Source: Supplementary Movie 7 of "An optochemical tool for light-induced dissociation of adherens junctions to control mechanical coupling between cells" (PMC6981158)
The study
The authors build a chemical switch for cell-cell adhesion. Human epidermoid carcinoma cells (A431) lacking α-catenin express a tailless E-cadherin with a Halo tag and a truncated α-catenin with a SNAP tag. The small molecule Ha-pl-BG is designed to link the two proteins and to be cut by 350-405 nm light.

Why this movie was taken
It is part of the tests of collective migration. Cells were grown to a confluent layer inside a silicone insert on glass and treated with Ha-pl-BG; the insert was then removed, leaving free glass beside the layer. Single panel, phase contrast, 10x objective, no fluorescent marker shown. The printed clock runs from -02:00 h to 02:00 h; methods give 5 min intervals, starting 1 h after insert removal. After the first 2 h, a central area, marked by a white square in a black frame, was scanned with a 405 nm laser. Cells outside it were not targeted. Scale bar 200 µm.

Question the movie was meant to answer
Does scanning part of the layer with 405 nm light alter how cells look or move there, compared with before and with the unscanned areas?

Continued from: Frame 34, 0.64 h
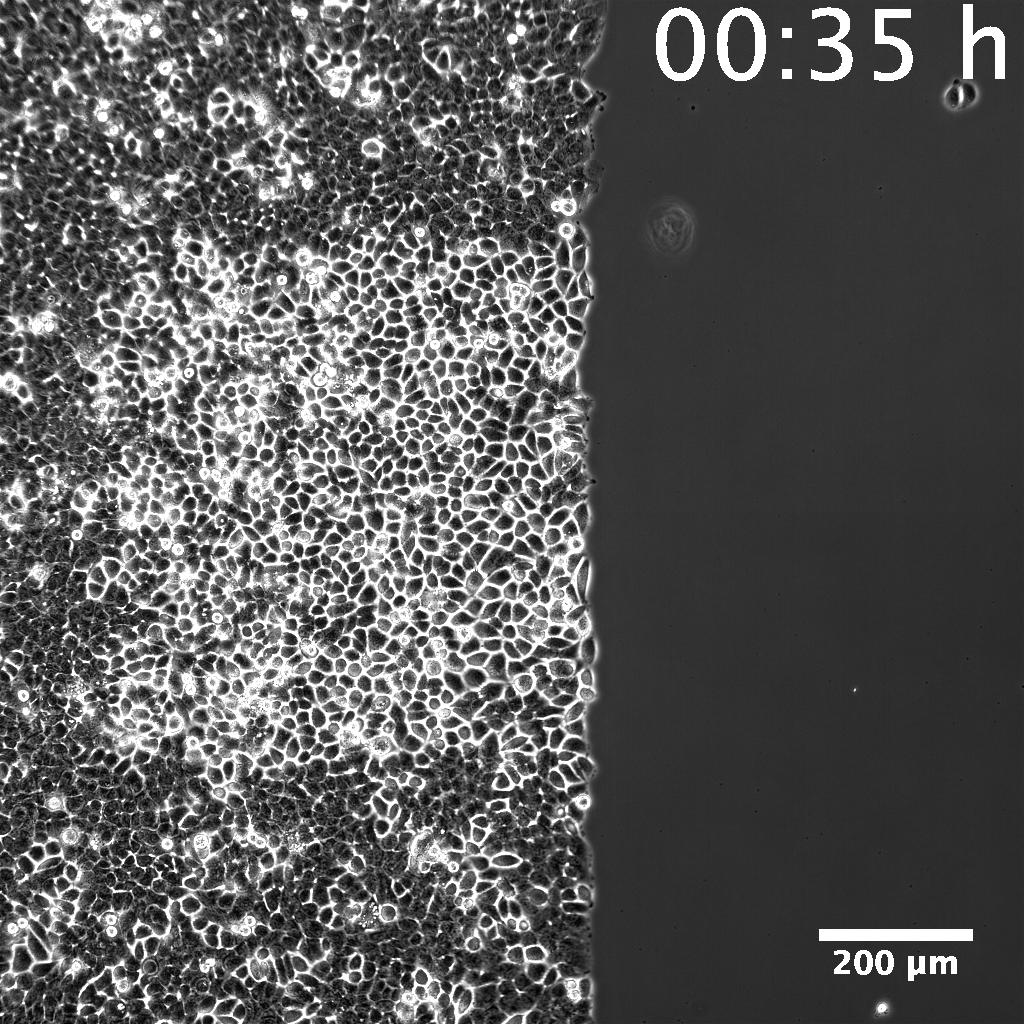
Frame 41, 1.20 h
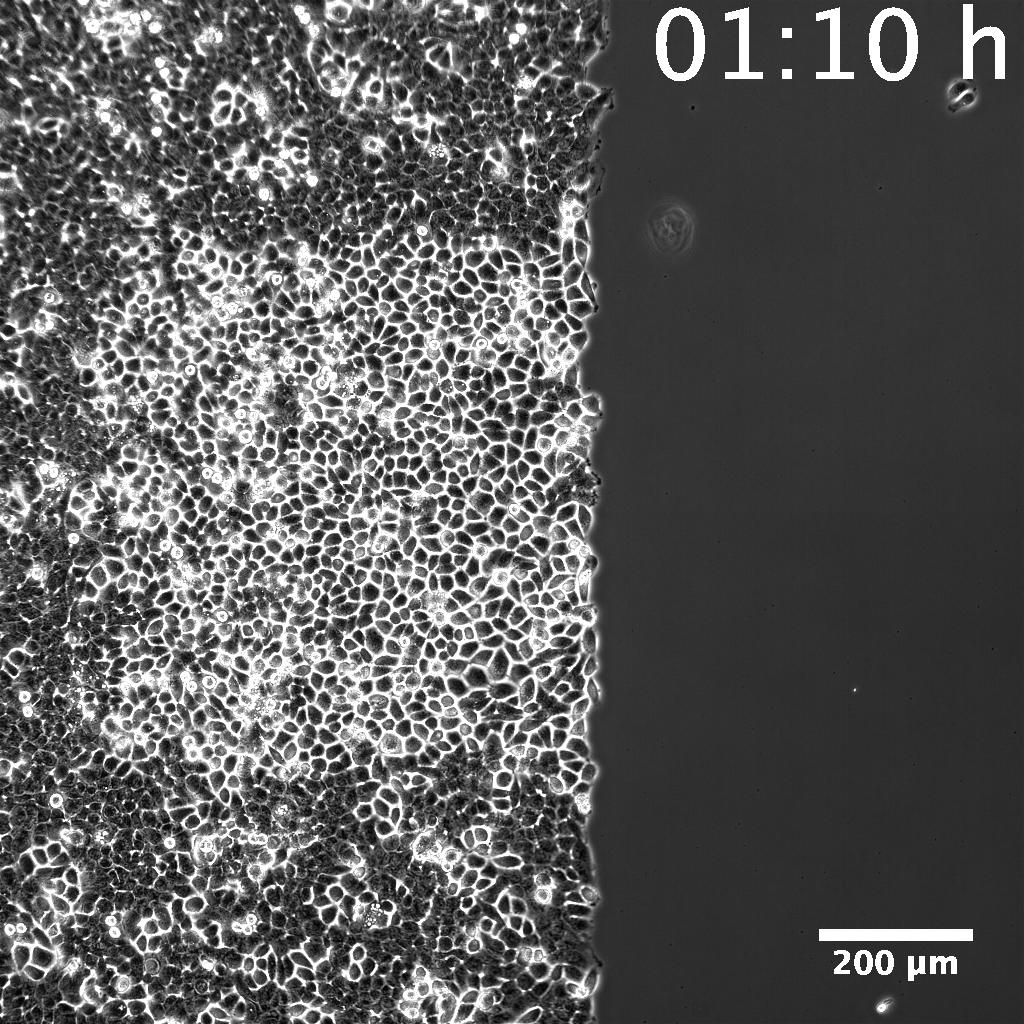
The lit cells remain uncoupled more than an hour after the scan, but some are now changing shape within the loosened layer. Bright borders still outline most of them and the square keeps its outline, so there is neither general resealing nor a wave of loosening into the unlit sheet. A few cells behind the lower lit front are large, flat polygons, and a small patch beside them looks more compact. They probably respread on the glass by Rac-driven protrusion as contraction eases, so closer packing need not mean that cadherin has reconnected to actin.

The two margin cells that rounded up just above the square have each become a pair, and rounded cells inside the lit layer have also formed doublets. Division therefore continues in and beside the loosened area, which argues against gross light damage.

The lit front stays continuous and gains about 4-9 µm, comparable with most unlit stretches, where the gain is about 3-7 µm; only the uppermost unlit edge, led by a pointed protrusion, gains more, about 11 µm. Individual lit edge cells bulge or change shape without escaping, so lost coupling has still not produced scattering. Loose clusters outside the square keep remodelling, as they did before illumination.

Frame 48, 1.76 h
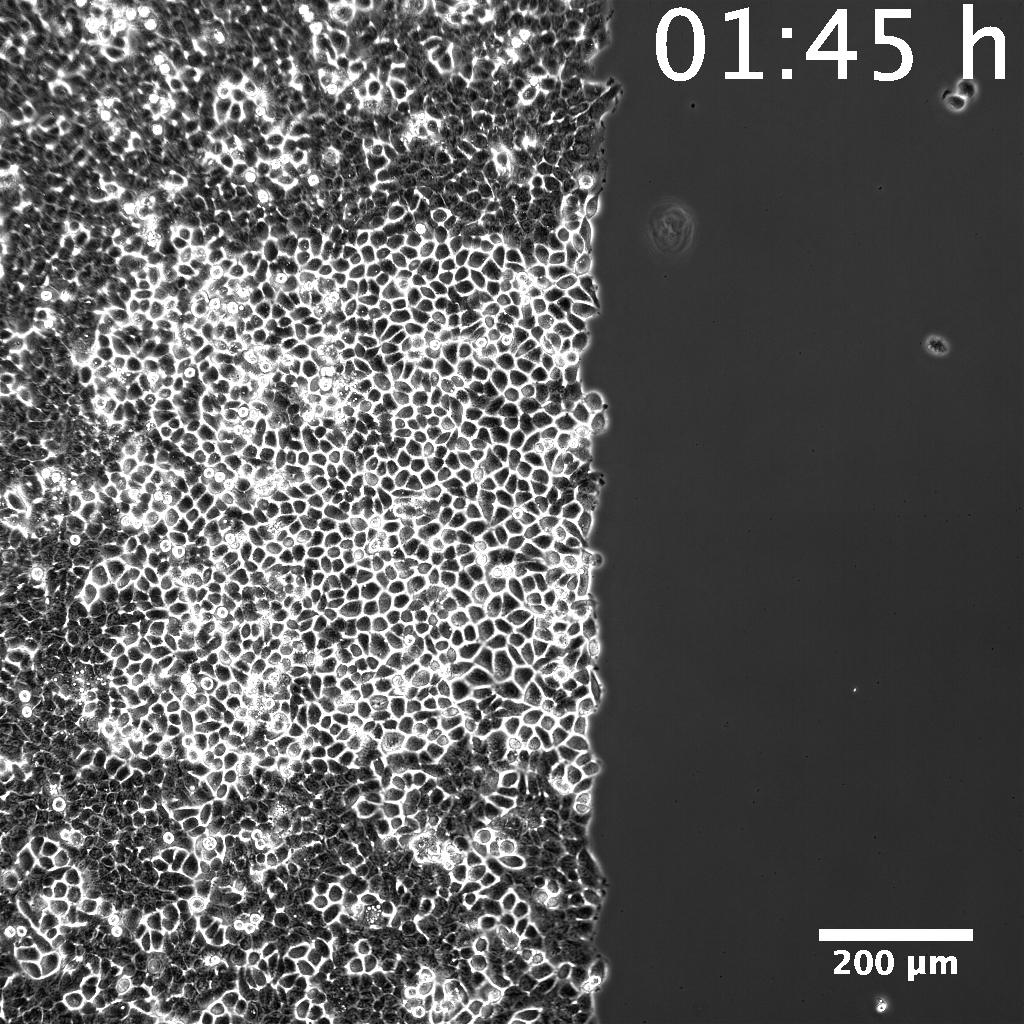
The lit cells remain uncoupled nearly two hours after the scan, still outlined by widened bright borders with no general resealing, as expected if the linker is permanently cut. The flattened polygons behind the lower lit front persist, while the more compact patch beside them seems to have opened again, supporting respreading and shape fluctuation over restored cadherin-actin coupling. At least two rounded cells in the lit layer near the front have become doublets, so lit cells can still complete division.

The upper boundary stays within about one cell row of its earlier position. Daughters of the margin cells that divided just above it have respread as bright-bordered cells, which makes the edge there ragged without showing that loosening has spread. Loose clusters deeper in the unlit sheet are slightly more common.

The lit front gains only a few micrometres, with a rounded edge cell bulging out but staying attached. Unlit stretches gain up to about 8 µm, including a pointed protrusion above, a difference still too small to show slower migration. A round body crosses the bare glass at over 20 µm per minute, far too fast for crawling A431 cells, so it is probably a drifting detached cell of unseen origin, not scattering.

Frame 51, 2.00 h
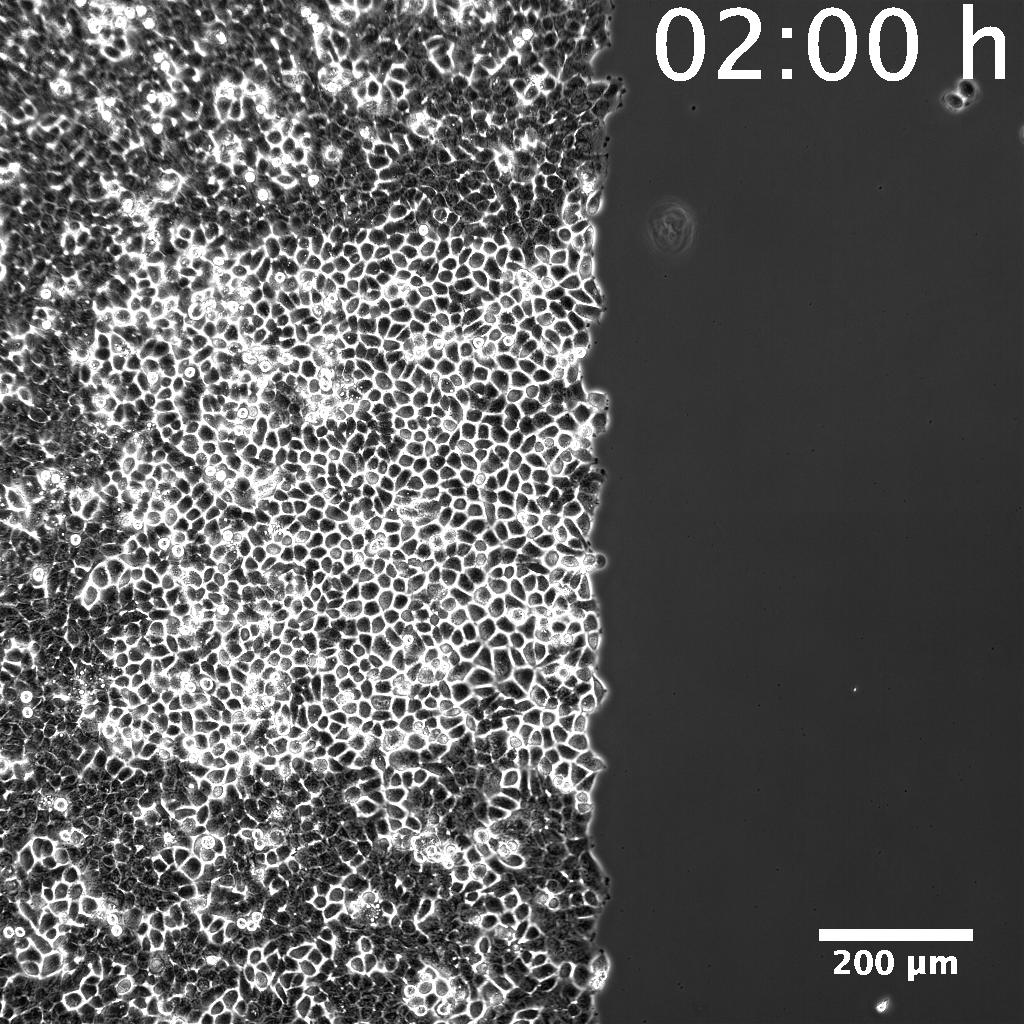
The lit cells end the movie still uncoupled: two hours after the scan, widened borders outline nearly all of them, with no general resealing. The edge of the loosened area has not advanced further, so it does not behave like a spreading signal. Blurrier contacts in the deep upper sheet probably reflect focus drift.

Lit edge cells remain active, pushing out small pointed protrusions that gain a few micrometres, while one rounded cell bulges forward without clearly detaching. Their leading-edge actin machinery therefore probably still works, which argues against general cell damage but not against milder 405 nm stress. The drifting round body follows a steady course out of view, supporting passive transport.

Overall, light changes cell appearance locally and lastingly, as expected if cadherin loses actin coupling, and lit cells also move less in step with their neighbours than before the scan. Advance itself is not clearly changed: over these two hours lit stretches of the front gain about 10-20 µm and unlit stretches about 9-33 µm, with wide overlap. The lit sheet thus loses coordination without scattering, probably because crowding and attachment to the glass hold uncoupled cells in place.

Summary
These A431 cells hold together through a synthetic junction: Ha-pl-BG should bridge tailless E-cadherin to truncated α-catenin, and so to actin. From -02:00 to 00:00 h, the cells form a compact sheet whose continuous front gains roughly 8-25 µm, led by margin cells. Interior cells meanwhile round up, form doublets and reintegrate, consistent with division, and a few clusters loosen and tighten without light.

The 405 nm scan should cut the linker. In the first cell image after it, widened bright borders outline nearly every cell across the square. Cortical contraction probably pulls the bodies apart once cadherin loses its anchor, while attachment to the glass keeps them in place. The clock repeats 00:00 h, but the whole front, lit and unlit, has advanced 7-15 µm between the two images, so probably much more than 5 min passed and the speed of the response is unknown. The state lasts to 02:00 h with only local reshaping. Lit cells still divide and protrude, and none clearly leaves the front.

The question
For appearance the answer is clear: the compact sheet becomes broadly loosened after the scan, and at 02:00 h the loosened area still matches the mapped square, within compact but patchy unlit sheet. Place and order tie this to light. In companion movies, the same cells without linker show similar bright outlines, and junctions made with a photostable linker survive 350 nm light. Both favour linker cleavage, though the latter control used a different light source.

For movement the answer is partial. Lit cells about 60 µm apart share less than half as much of their motion after the scan as before, a change smaller or inconsistent in unlit strips. In companion movies, linked sheets show clear coordination at this distance and unlinked sheets almost none. This fits lost coupling, but it is one sheet with small displacements. Migration is not clearly slowed: after the scan the lit front gains about 10-20 µm and unlit stretches about 9-33 µm. Interior cells mostly keep their neighbours.

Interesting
First, unlit sheet also loosens. Bright borders there are already more common in the first image after the scan, nearly doubling below the square, and increase further to 02:00 h. A linked sheet in a companion movie without a scan shows a slower rise, so ageing of the culture may explain part; newly made unbridged proteins, stray light or altered tension could add to it. I am confident of the increase, but not of its cause. Matched sheets with no scan, or with linker resupplied, would test it.

Second, the loosened area ends within about a cell of the square in the upper interior, but along the margin it reaches roughly 70 µm beyond. Pull from lit neighbours or scattered light could do this. I am fairly sure of the overlap, less so of the cause. A photoactivatable dye would map the dose, and blebbistatin would test whether contraction is needed.

Third, lit cells lose coordination without scattering, and some behind the lower lit front become broad polygons. Remaining cadherin binding, desmosomes or crowding may hold them, while respreading on glass may flatten them. I am confident they stay together, but the mechanism is a guess. Sparser sheets, calcium removal, desmoplakin depletion and actin imaging could separate these.

